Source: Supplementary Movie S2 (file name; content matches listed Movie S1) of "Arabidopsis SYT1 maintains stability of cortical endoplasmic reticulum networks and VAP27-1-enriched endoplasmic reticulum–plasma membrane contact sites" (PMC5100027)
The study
The authors use live confocal imaging, immunolabelling and a mutant to study where the Arabidopsis membrane protein SYT1 lies in plant cells, and how it relates to another protein, VAP27-1, and to the endoplasmic reticulum (ER).

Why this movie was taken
To view SYT1 together with the ER in living cells. According to the paper, both constructs are transiently co-expressed in Nicotiana benthamiana leaf epidermis, imaged about 2 days after infiltration. Green is Arabidopsis SYT1-GFP, driven by its own promoter; red is RFP-HDEL, which marks the ER lumen; overlap looks yellow. The channels are merged in one panel. A title card reads "With More ER Tubules"; whether other clips or cards follow is not known. The scale bar is 1 µm; the printed clock reads 1 min 29.5 s in the last usable frame. The frame interval is not stated.

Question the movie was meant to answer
How is the SYT1 signal distributed relative to the ER marker, and how do both behave over time?

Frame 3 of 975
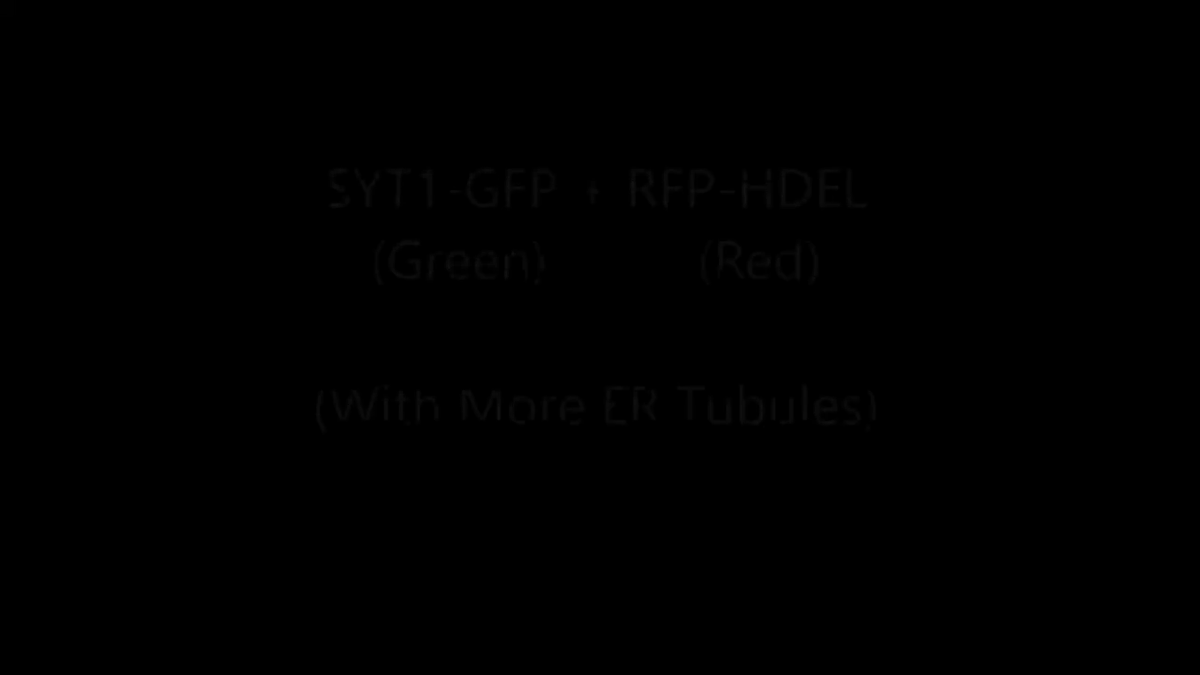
The system is the cortical endoplasmic reticulum of a leaf epidermal cell, where a large vacuole presses a thin layer of cytoplasm against the plasma membrane. In plant cells generally, this ER is a continuous network of tubules, flat cisternae and three-way junctions. Myosins moving along actin keep remodelling it, while some sites stay anchored to the plasma membrane.

SYT1 is a candidate for holding such sites. From other work, its N-terminal region anchors it in the ER membrane, an SMP domain can bind lipids, and its two C2 domains can bind plasma-membrane phospholipids, so it could bridge the two membranes. VAP27-1 also marks ER–plasma membrane contacts, but it is not labelled here.

RFP-HDEL is retained in the lumen and should report the whole ER, while SYT1-GFP shows where this one membrane protein gathers. The test is whether SYT1 spreads along the network or concentrates at particular places, and whether those places stay put while tubules move.

No cell is visible yet: the frame holds only the fading title card, so the state of the ER cannot be judged. Its words "With More ER Tubules" suggest a region was chosen where tubules outnumber cisternae, probably making SYT1's position on individual tubules easier to see.

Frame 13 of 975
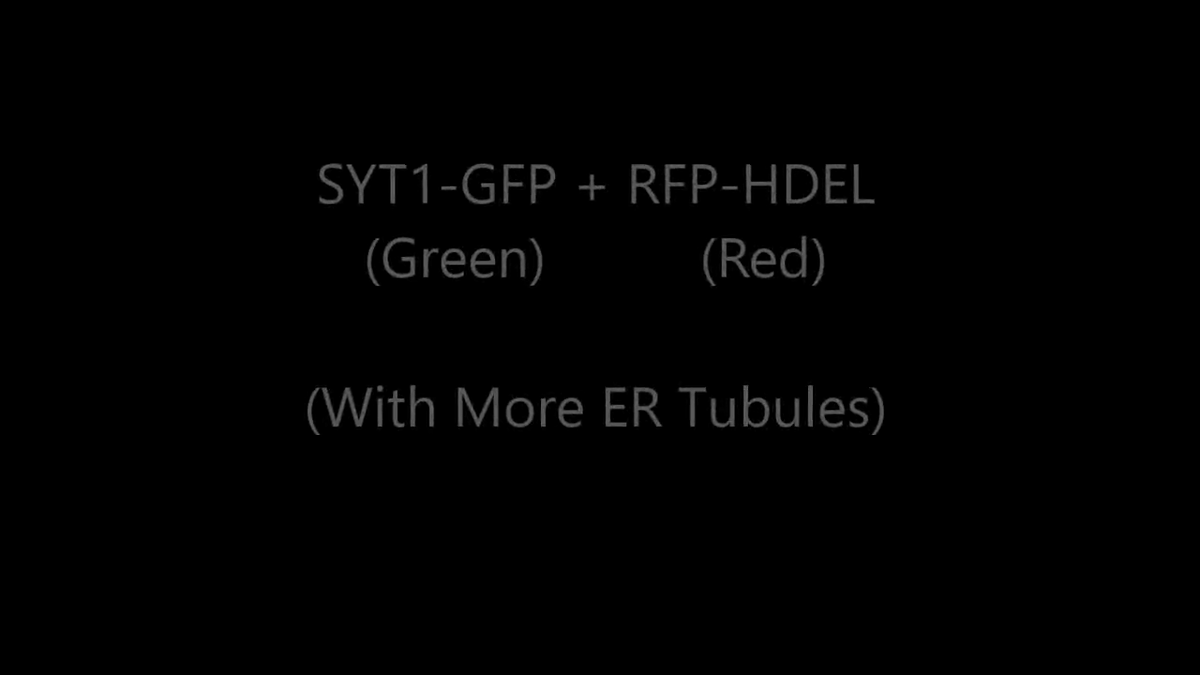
The cell is still not in view. Only the title card has grown clearer, so nothing can yet be said about how SYT1 or the ER behaves, and no biological time can be counted over this interval.

The card does confirm the pairing of a membrane protein, SYT1-GFP, with a lumenal marker, RFP-HDEL, and that affects how overlap should be read. In human cells, ER tubules are only about 90 nm across (PMC5705721), and plant tubules are probably similarly narrow, below the resolution of a confocal microscope. SYT1 in the tubule membrane and RFP-HDEL inside it would therefore coincide even if SYT1 were evenly spread. Overlap alone would show only that SYT1 is on or very near the ER. Evidence for specialised contact sites would have to come from SYT1 rising relative to RFP-HDEL at particular spots, and from those spots persisting while neighbouring tubules move.

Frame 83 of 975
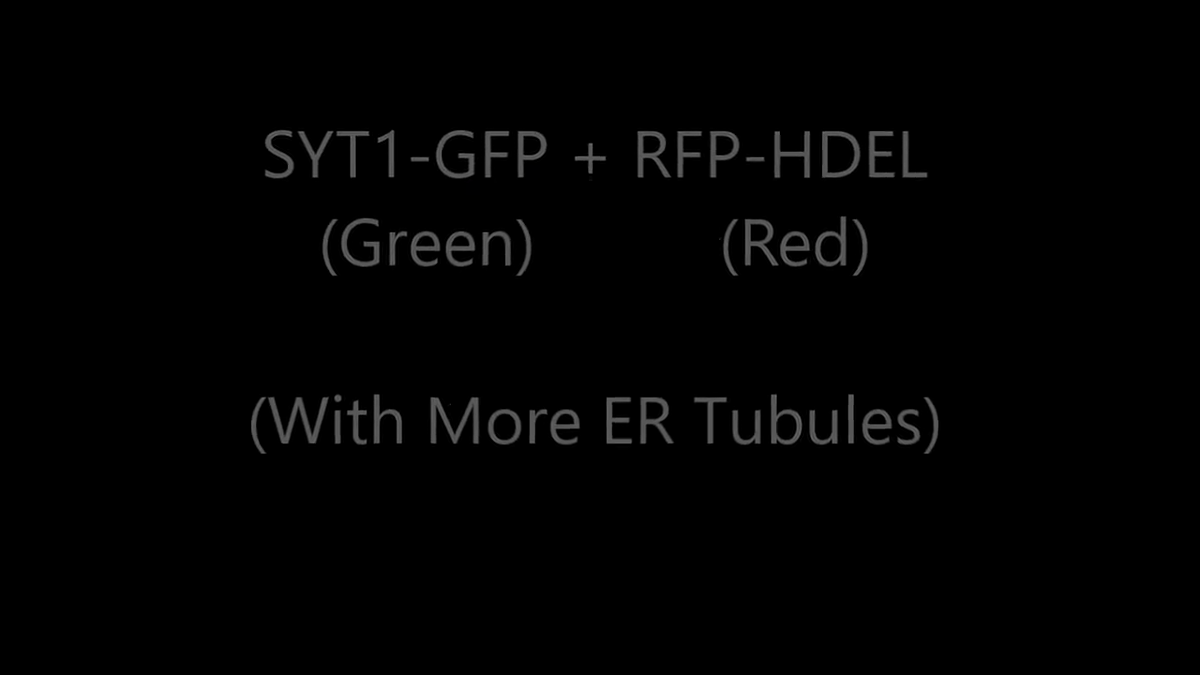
The ER and SYT1 are still out of view: the title card has come up fully and is now fading, so this interval says nothing about the cell's behaviour.

One point about expression matters before the cell appears. SYT1-GFP is driven by its own Arabidopsis promoter, which probably keeps its level lower than a strong viral promoter would. That matters because, in other work, overproduced ER membrane and tethering proteins can reshape the network or enlarge its contacts with the plasma membrane. Transient expression in *N. benthamiana* still adds SYT1 to whatever related proteins the cell already has, and gene dose varies between cells. The abundance of tubules named on the card therefore cannot be credited to SYT1 from this movie alone. It could equally reflect the cell's age, its actin activity or the region chosen.

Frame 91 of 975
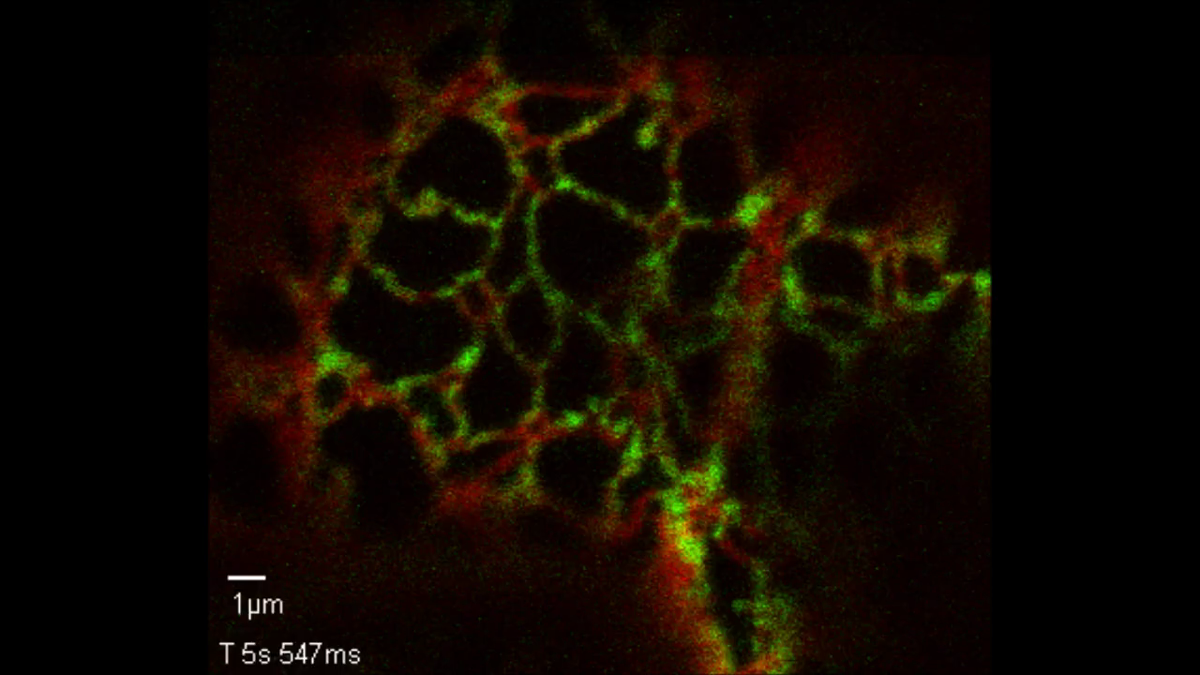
The cortical ER is now in view as an open network of tubules joined mostly at three-way junctions, enclosing polygons roughly 1–3 µm across, which fits the card's description. SYT1 follows this network, but its ratio to RFP-HDEL varies. Many tubules carry both, while SYT1 dominates in short beads and patches at some junctions, along some tubules and at a blunt tip. A few tubules and a broad, blurred band show mostly RFP-HDEL.

This patchiness argues against SYT1 simply spreading evenly through the ER membrane. Its enriched patches are probably where its C2 domains engage the plasma membrane, though the plasma membrane is not labelled. The blurred band is probably thicker ER in a cytoplasmic strand lying deeper, away from the cortex, where such contacts would be scarce. If the channels were scanned in turn, fast-moving ER could also separate the two signals. One time point, at 5.5 s, cannot show whether the patches are anchored.

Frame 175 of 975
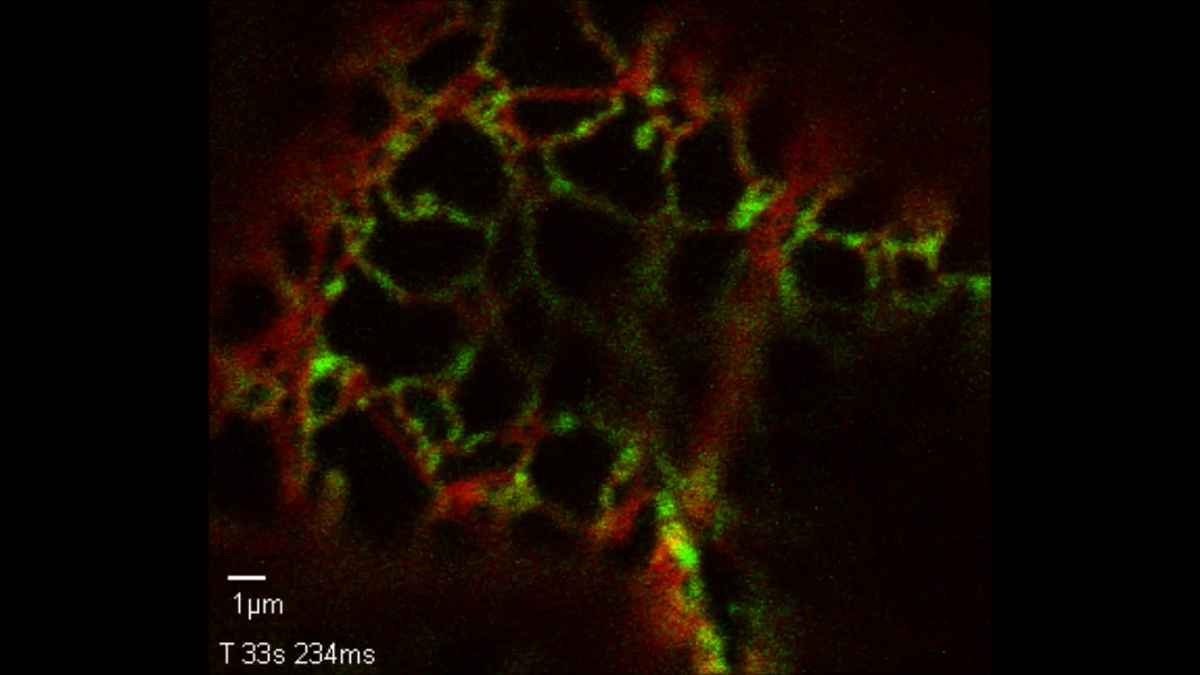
The ER lattice keeps nearly the same layout for about 28 s, and SYT1's enriched patches persist with it. The patch beside the broad RFP-HDEL-rich band, the one at the left-hand junction, the blunt tip and a bead along a lower tubule all stay within about 0.2 µm of their starting positions. This fits anchoring, probably to the plasma membrane. It is not yet a strong test, because most surrounding tubules and junctions also barely move.

The clearest movement is in ER with little SYT1. Between 28 and 33 s a lumen-rich tubule near the lower edge slides sideways by about 0.4–0.6 µm, and the lumenal patch it approaches brightens, probably as actin–myosin pulls membrane and contents toward the edge. The RFP-HDEL-rich band also shifts and straightens.

Around 33 s both markers fade in the centre while tubules sharpen near the upper and left edges, so this is probably a focus shift across a curved cortex, not ER loss. The band outlasts the central network, supporting the earlier guess that it lies deeper.

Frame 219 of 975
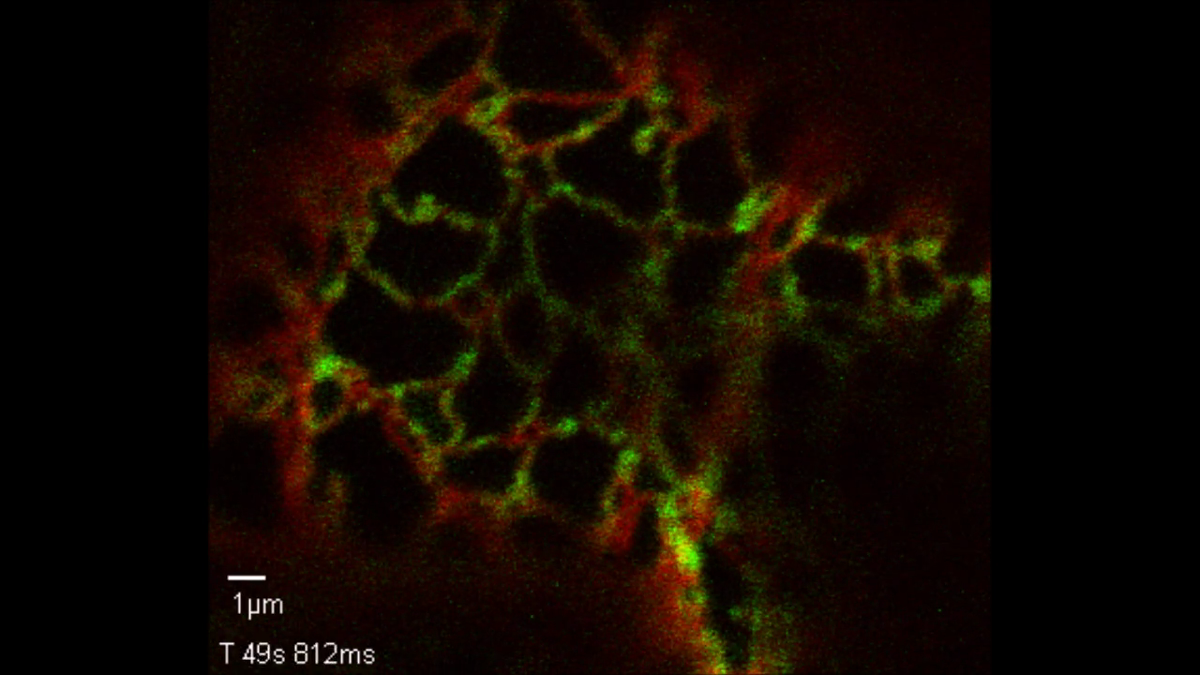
The cortical ER keeps its framework while its lumen-rich parts rearrange. The central tubules partly sharpen again in nearly the same layout, supporting the earlier view that they had left focus rather than been lost.

The clearest change is in ER rich in RFP-HDEL but poor in SYT1. By about 39 s the tubule that slid toward the lower edge has merged with it, so the two openings it separated become one. The broad lumenal patch there then shrinks to a small spot by about 44 s and fades further by 50 s, while the SYT1-rich junction beside it remains. The broad band stays dim, and its upper end opens into separate strands around a gap. Actin–myosin activity is probably moving ER membrane and contents here, though ER leaving focus could explain part of the dimming.

SYT1's main patches, including the left-hand junction, the one beside the band and the blunt tip, persist within a fraction of a micrometre. This contrast strengthens the case for anchoring, but many ordinary tubules are also stable. With about 5.5 s between clock readings, faster exchange of SYT1 molecules within a patch would go unseen.

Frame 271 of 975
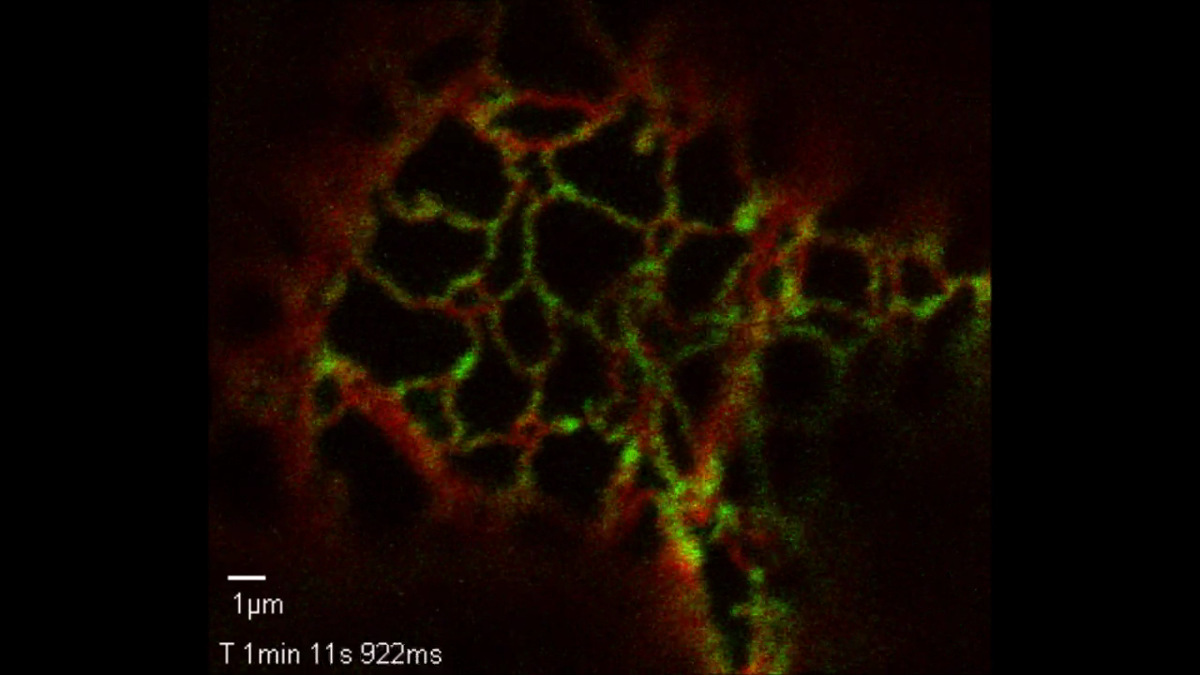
The cortical ER keeps its lattice for another 22 s, while lumen-rich regions and a few junctions reshape locally. Below the left-hand junction, RFP-HDEL broadens into a thick, SYT1-poor band by about 66–72 s, probably through ER sliding along actin or lumenal flow, though deeper ER entering focus could contribute. Higher up, a three-sided mesh rounds into a lens, its upper side still RFP-HDEL-rich and its lower side carrying more SYT1, so neighbouring tubules keep different compositions as their shape changes.

SYT1's bead on the lower tubule and the patch beside the broad band hold position. The left-hand patch and blunt tip also stay but dim; because ER near them blurs while central tubules sharpen, focus drift, perhaps with bleaching, explains this better than SYT1 loss.

The broad band sharpens together with SYT1-bearing tubules alongside and across it, so its earlier fading was probably partly focus, and my claim that it lies deeper is weaker.

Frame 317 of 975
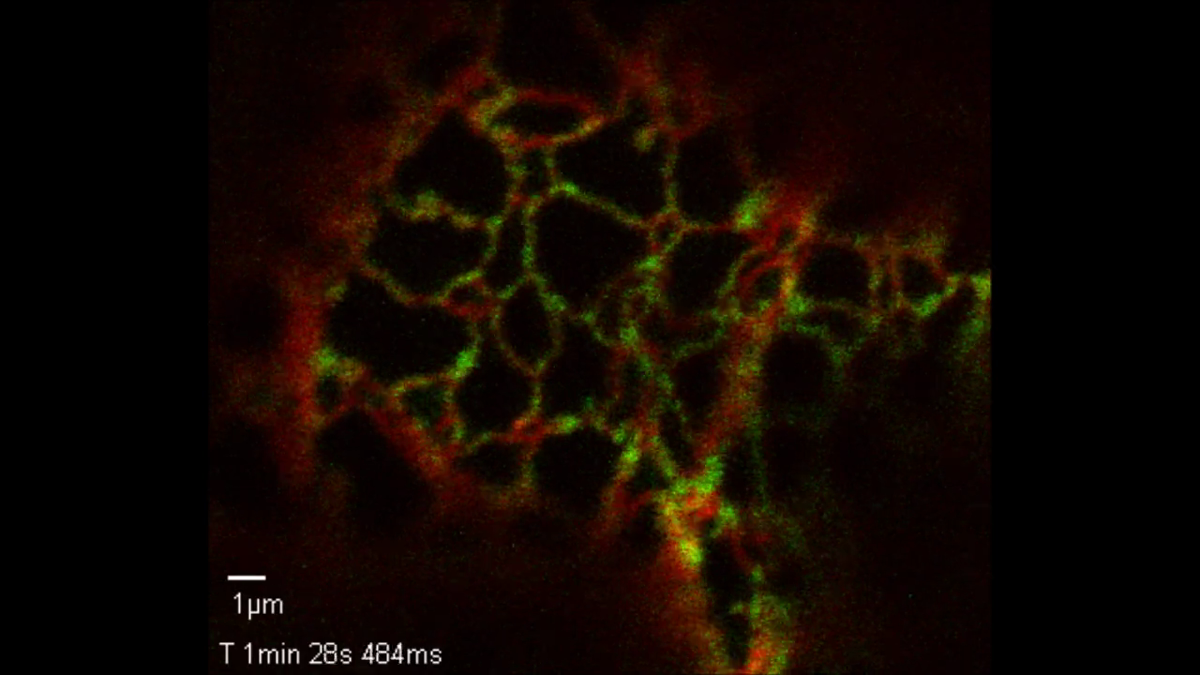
The cortical ER moves lumen-rich material past SYT1 sites that hardly shift. Below the left-hand junction, the thick RFP-HDEL band persists to about 77 s, then narrows, and by 88 s its upper end is only a thin, dim link. Over the same period, RFP-HDEL strengthens along the adjacent left margin. Actin–myosin activity could be sliding ER between these places, but separate focus changes could look similar, so direct transfer is not shown.

SYT1 at that junction stays put as the band thins, as does the bright patch on the next tubule inward. This fits local anchoring better than passive carriage with the bulk ER. The patch beside the broad band and the lower bead keep their places but become less compact, so position is steadier than shape or intensity.

Near the top of the broad band, RFP-HDEL-rich ER now outlines a small loop. The upper mesh widened at 77 s and narrowed to a lens again by 88 s, so its shape fluctuates over seconds; it has not returned to its original three-sided form for more than a moment.

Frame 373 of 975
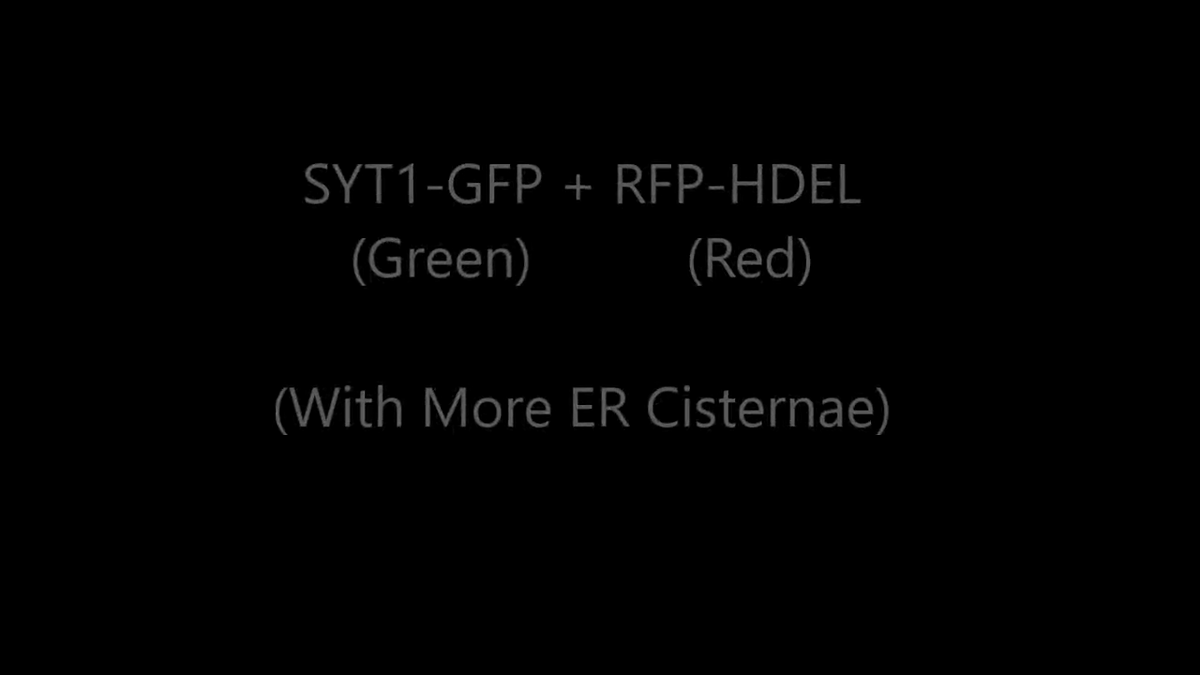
In its last 11 s on view, the cortical ER keeps its tubular lattice while the broad RFP-HDEL-rich band remodels. By about 99.5 s the small loop near its top has merged into dense lumenal signal, probably as strands slide together, though blur could also hide the gap. At the band's base, RFP-HDEL briefly gathers into a round knot ringed by SYT1 at 94 s, then lengthens. SYT1 there changes shape as well, so not every SYT1-rich area is rigid. SYT1 at the left-hand junction, the next tubule inward and the lower bead stays in place, so anchoring remains the best reading.

The new card, "With More ER Cisternae", probably introduces a separate region or cell, not tubules turning into sheets. Cisternae are wide enough to resolve laterally, so they offer a better test: SYT1 could cover the sheet, line its edges or gather in patches.

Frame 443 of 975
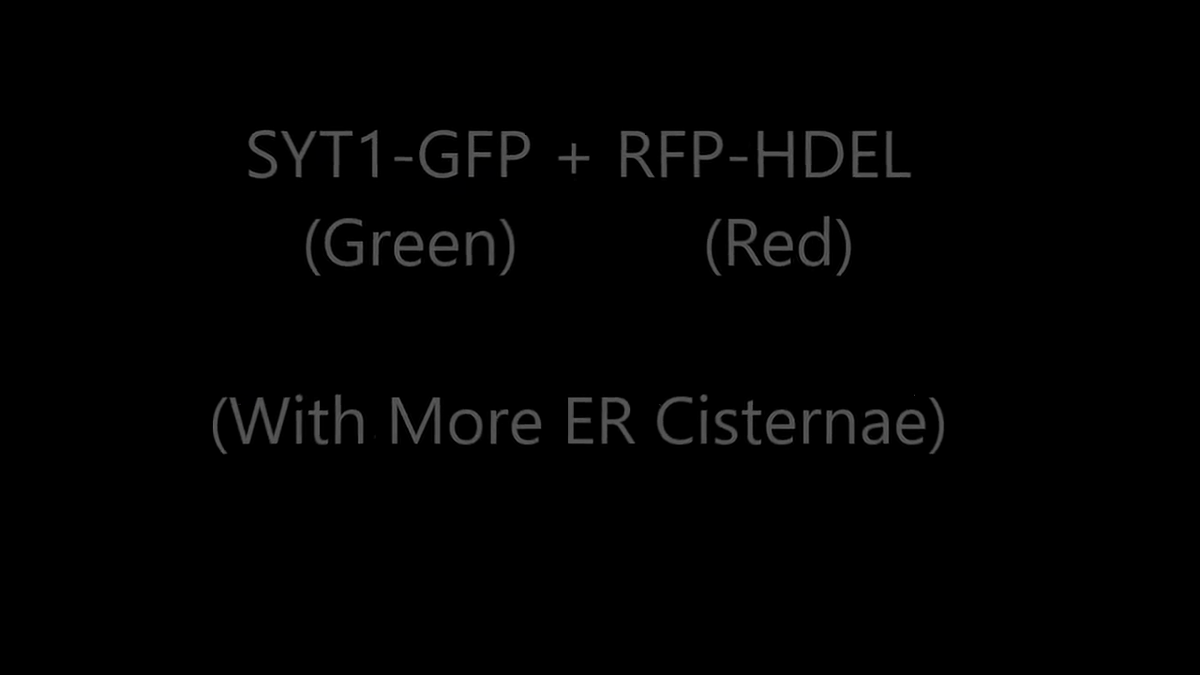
The ER and SYT1 remain out of view while the second title card comes up and fades, so this interval shows nothing about how either behaves and counts as no biological time.

The coming switch to cisternae changes how the two markers should be compared. RFP-HDEL scales with lumen volume, whereas an evenly spread membrane protein scales with membrane area. For similar thickness, a flat cisterna has about half a tubule's membrane area per unit of lumen, so it would look somewhat lumen-rich even if SYT1 had no preference. My earlier reading of SYT1-poor bands as ER with few plasma-membrane contacts should therefore be softened, because geometry could explain part of that difference.

Geometry would not readily explain discrete SYT1 patches within a flat sheet. SYT1 along sheet edges would be ambiguous, since it could reflect either membrane curvature, as reticulons prefer in other work, or contact sites located there.

